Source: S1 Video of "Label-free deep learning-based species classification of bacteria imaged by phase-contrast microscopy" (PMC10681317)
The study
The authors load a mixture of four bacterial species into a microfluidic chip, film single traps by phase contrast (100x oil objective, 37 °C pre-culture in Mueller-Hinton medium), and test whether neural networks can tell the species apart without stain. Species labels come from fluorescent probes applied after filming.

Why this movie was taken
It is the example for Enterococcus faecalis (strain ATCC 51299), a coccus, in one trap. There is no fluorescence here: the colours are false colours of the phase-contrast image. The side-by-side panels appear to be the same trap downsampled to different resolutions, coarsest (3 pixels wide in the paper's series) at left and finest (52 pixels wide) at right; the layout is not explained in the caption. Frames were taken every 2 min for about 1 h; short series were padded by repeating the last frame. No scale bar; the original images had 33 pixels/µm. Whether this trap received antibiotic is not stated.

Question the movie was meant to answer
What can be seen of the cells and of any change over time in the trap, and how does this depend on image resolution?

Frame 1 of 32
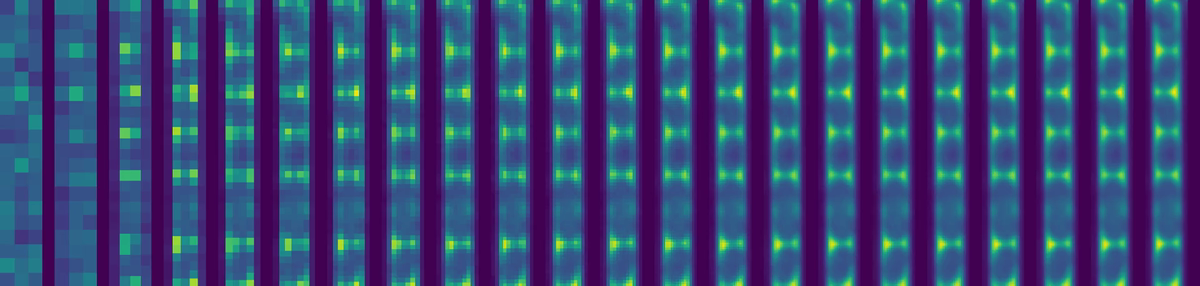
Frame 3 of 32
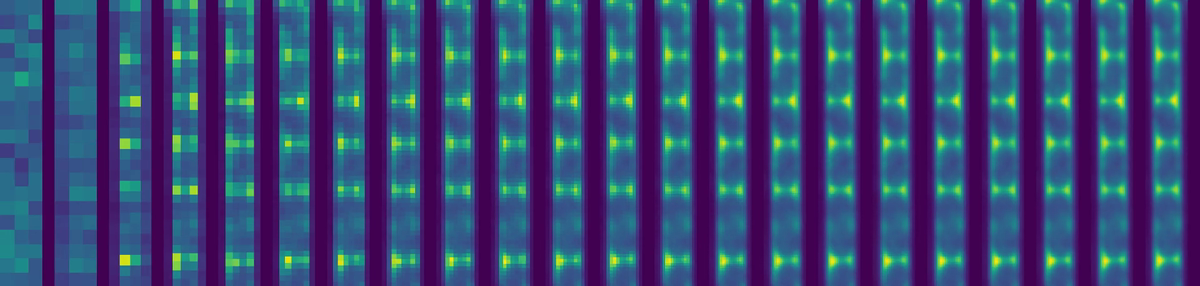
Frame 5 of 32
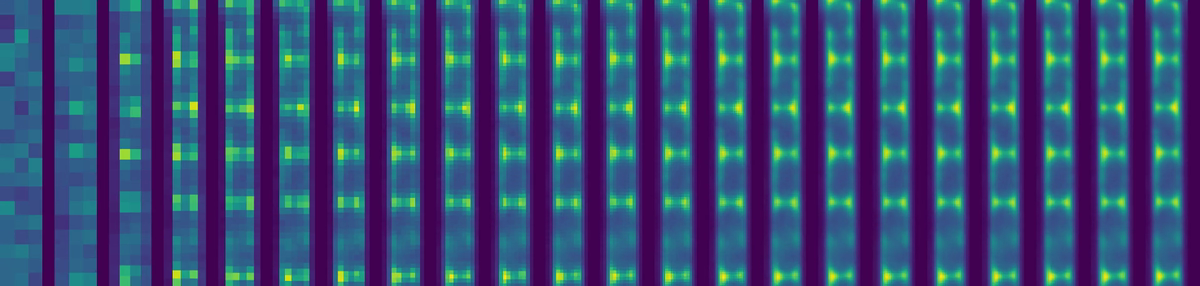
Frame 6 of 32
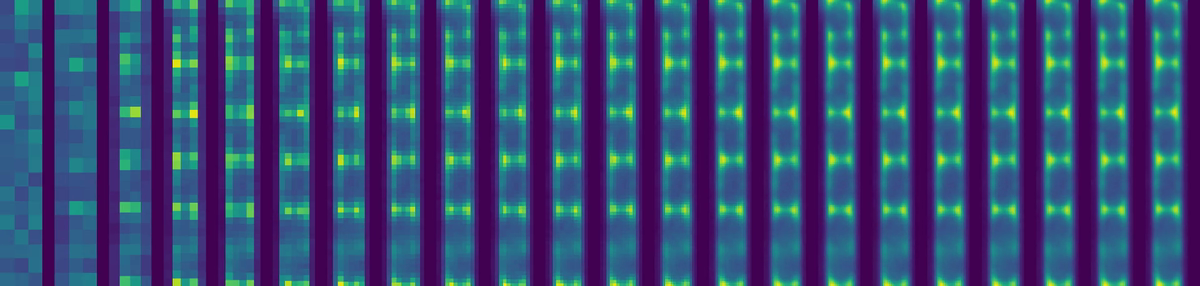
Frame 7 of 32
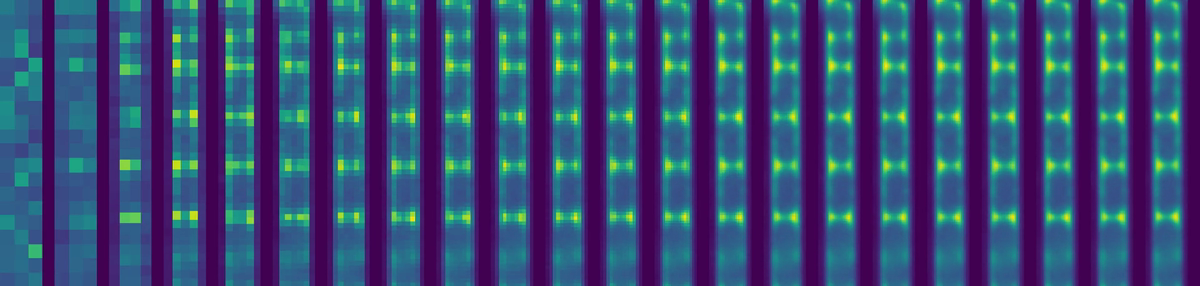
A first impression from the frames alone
The file keeps a strict left-right alternation, and each new division hinge reverses the neighbours needed to preserve it. Seen: alternation is not new at frame 20. In frame 1 the first five junctions already favour roughly alternate sides, with the fourth nearly even. As the top cell's first site deepens, the second junction changes bright side between frames 7 and 8, the third evens and reverses by about frame 10, and the older site ends up alternating with those below. In frames 17-19, sites deepen in two adjacent cells; the junction between them reverses (even at frame 18), while the junctions beyond keep their side. In frames 26-30, the top cell and its sister gain sites; the older site between them reverses, while the junction below the sister does not. Inference: the file behaves like a compressed buckled chain. One new hinge shifts the phase of everything below it, and two new hinges flip only the junction between them. The flips come when the new sites have about 50-80% or more of junction brightness, so a flip may report mechanically when a constriction becomes flexible, before separation is visible. This extends the notes, which treated the zigzag as starting near 38 min. Trap asymmetry or rolling of bodies could contribute.

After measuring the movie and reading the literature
Zigzag of cocci rearranges as cells divide
In one narrow trap of round bacteria, neighbours lean mostly to alternate sides, and in three episodes of cell division five of the six older contacts expected to swing to the other side did so, though nothing yet shows that division causes the swing.

What cannot be claimed comes first. This is one trap with three division episodes. A link in time between new sites and reversals is not significant by circular shift (p 0.10-0.17). Compression and septum state were not measured, and none of the other three movies shows cocci.

Within those limits, much of the first reader's observation stands. Bright sides of the junctions reflect real posture: the dark neck lies opposite the bright side, and body tilt agrees in 74 of 75 strong cases. Neighbouring cells mostly lean alternately: 92 of 100 clear pairs, or 65 of 78 when only the deepest sites are used, against about half for random signs per lineage (p 0.0005-0.008 across thresholds). Alternation is present from frame 1.

Older contacts reverse in three episodes. At frame 8, as the top cell's new site deepens, the next three contacts change side; the fourth should, and only fades to even. In frames 17-20, new sites form in two adjacent cells and the contact between them reverses; the one below evens for a frame, then returns. In frames 27-29, two sites mature at the top and the contact between them reverses, while three below stay. In all, five of six expected reversals occurred, and five of five contacts expected to stay did so, one with that lapse. Apart from the fading contact drifting through zero, no mature contact reversed outside these episodes.

'Strict' is therefore wrong, and one exception is pointed. In frames 25-27 a single new site, reaching 0.98 of mature depth, leaves its neighbour unreversed until a second site has deepened. Neither single new hinge re-phased the whole file. There is no common depth at which reversal follows.

The best explanation is packing: ovoid bodies in a slightly wide trap form a zigzag, as compressed spheres do (PMC10336375), and division adds bodies that re-sort it. In one event a cell is seen to lean as a unit, straighten and fold. Whether a joined septum bends or loose cells pivot is untested, and a parity rule adds nothing beyond alternation with a held end.

The source passages searched do not describe the pattern. S2 Fig shows one similar reversal by eye, in a mixed trap; S1 Fig shows rods that also lean alternately in places. Nine literature searches and four papers read by keyword gave related buckling but no division-linked reversal. The deposited coccus traps are the place to test it.

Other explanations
1) Loose, already separated cells pivoting or packing, with division only adding bodies (25%, overlapping the best explanation). For: B swings fully within one frame, before A is clearly reversed; C lapses and returns. Against: the N1-A unit stays straight-bodied until its site deepens. Phase contrast cannot decide.
2) Coincidence in time between reversals and new sites (10-15%). For: three events, circular-shift p 0.10-0.17. Against: no mature-site reversal between the three episodes except D passing zero.
3) Reverse causation, folding making the site look deep (10%). Depth rises for several frames before each swing, against it; N6 rising 0.70 to 0.90 during the swing is for it.
4) Fixed illumination or trap asymmetry as sole cause (<5%). A left bias exists (mean L-R +12), and some heights carry only one sign (y 30-70 all plus, y 90-110 all minus), but y 110-130 has 7 of each and tracked sites reverse. It may contribute to N1 and N5 starting on the left.
5) Display or compression artefact (<3%). Neck and body tilt agree with brightness.

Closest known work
Nearest: PMC10336375 (opened by keyword): a line of contacting spheres compressed between stoppers buckles into an alternating zigzag, as in ions, colloids and droplets. Same: transverse alternation under confinement. Differs: fixed number of inert spheres. Left as new: living cocci whose lineage-tracked contacts reverse around divisions.
PMC13506060 (opened by keyword): single-file bacterial chains buckle as they grow in a liquid crystal. Differs: rods, no rigid trap, no division-linked reversal in passages read.
PMC13170230 (opened by keyword): S. aureus chains in tapered channels; about deformation, division and migration.
PMC12416834 (opened by keyword): the same group's seven-species work, including E. faecalis; classification only in passages read.
Not opened, search openings only: PMC6533293 (buckling in chaining B. subtilis), PMC5542707 (E. faecalis septum cleavage).

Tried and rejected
Position-fixed bright side as sole cause: rejected, both signs at one height and reversals of tracked sites, although several heights do carry one sign only. Chance alternation: p 0.0005-0.008 over 16 thresholds. Halo without tilt: rejected. A common depth threshold of 60-70%: not supported, N5 exceeds it for three frames without effect. Statistical timing link: not established, circular-shift p 0.10-0.17. Rod movies: uninformative control.

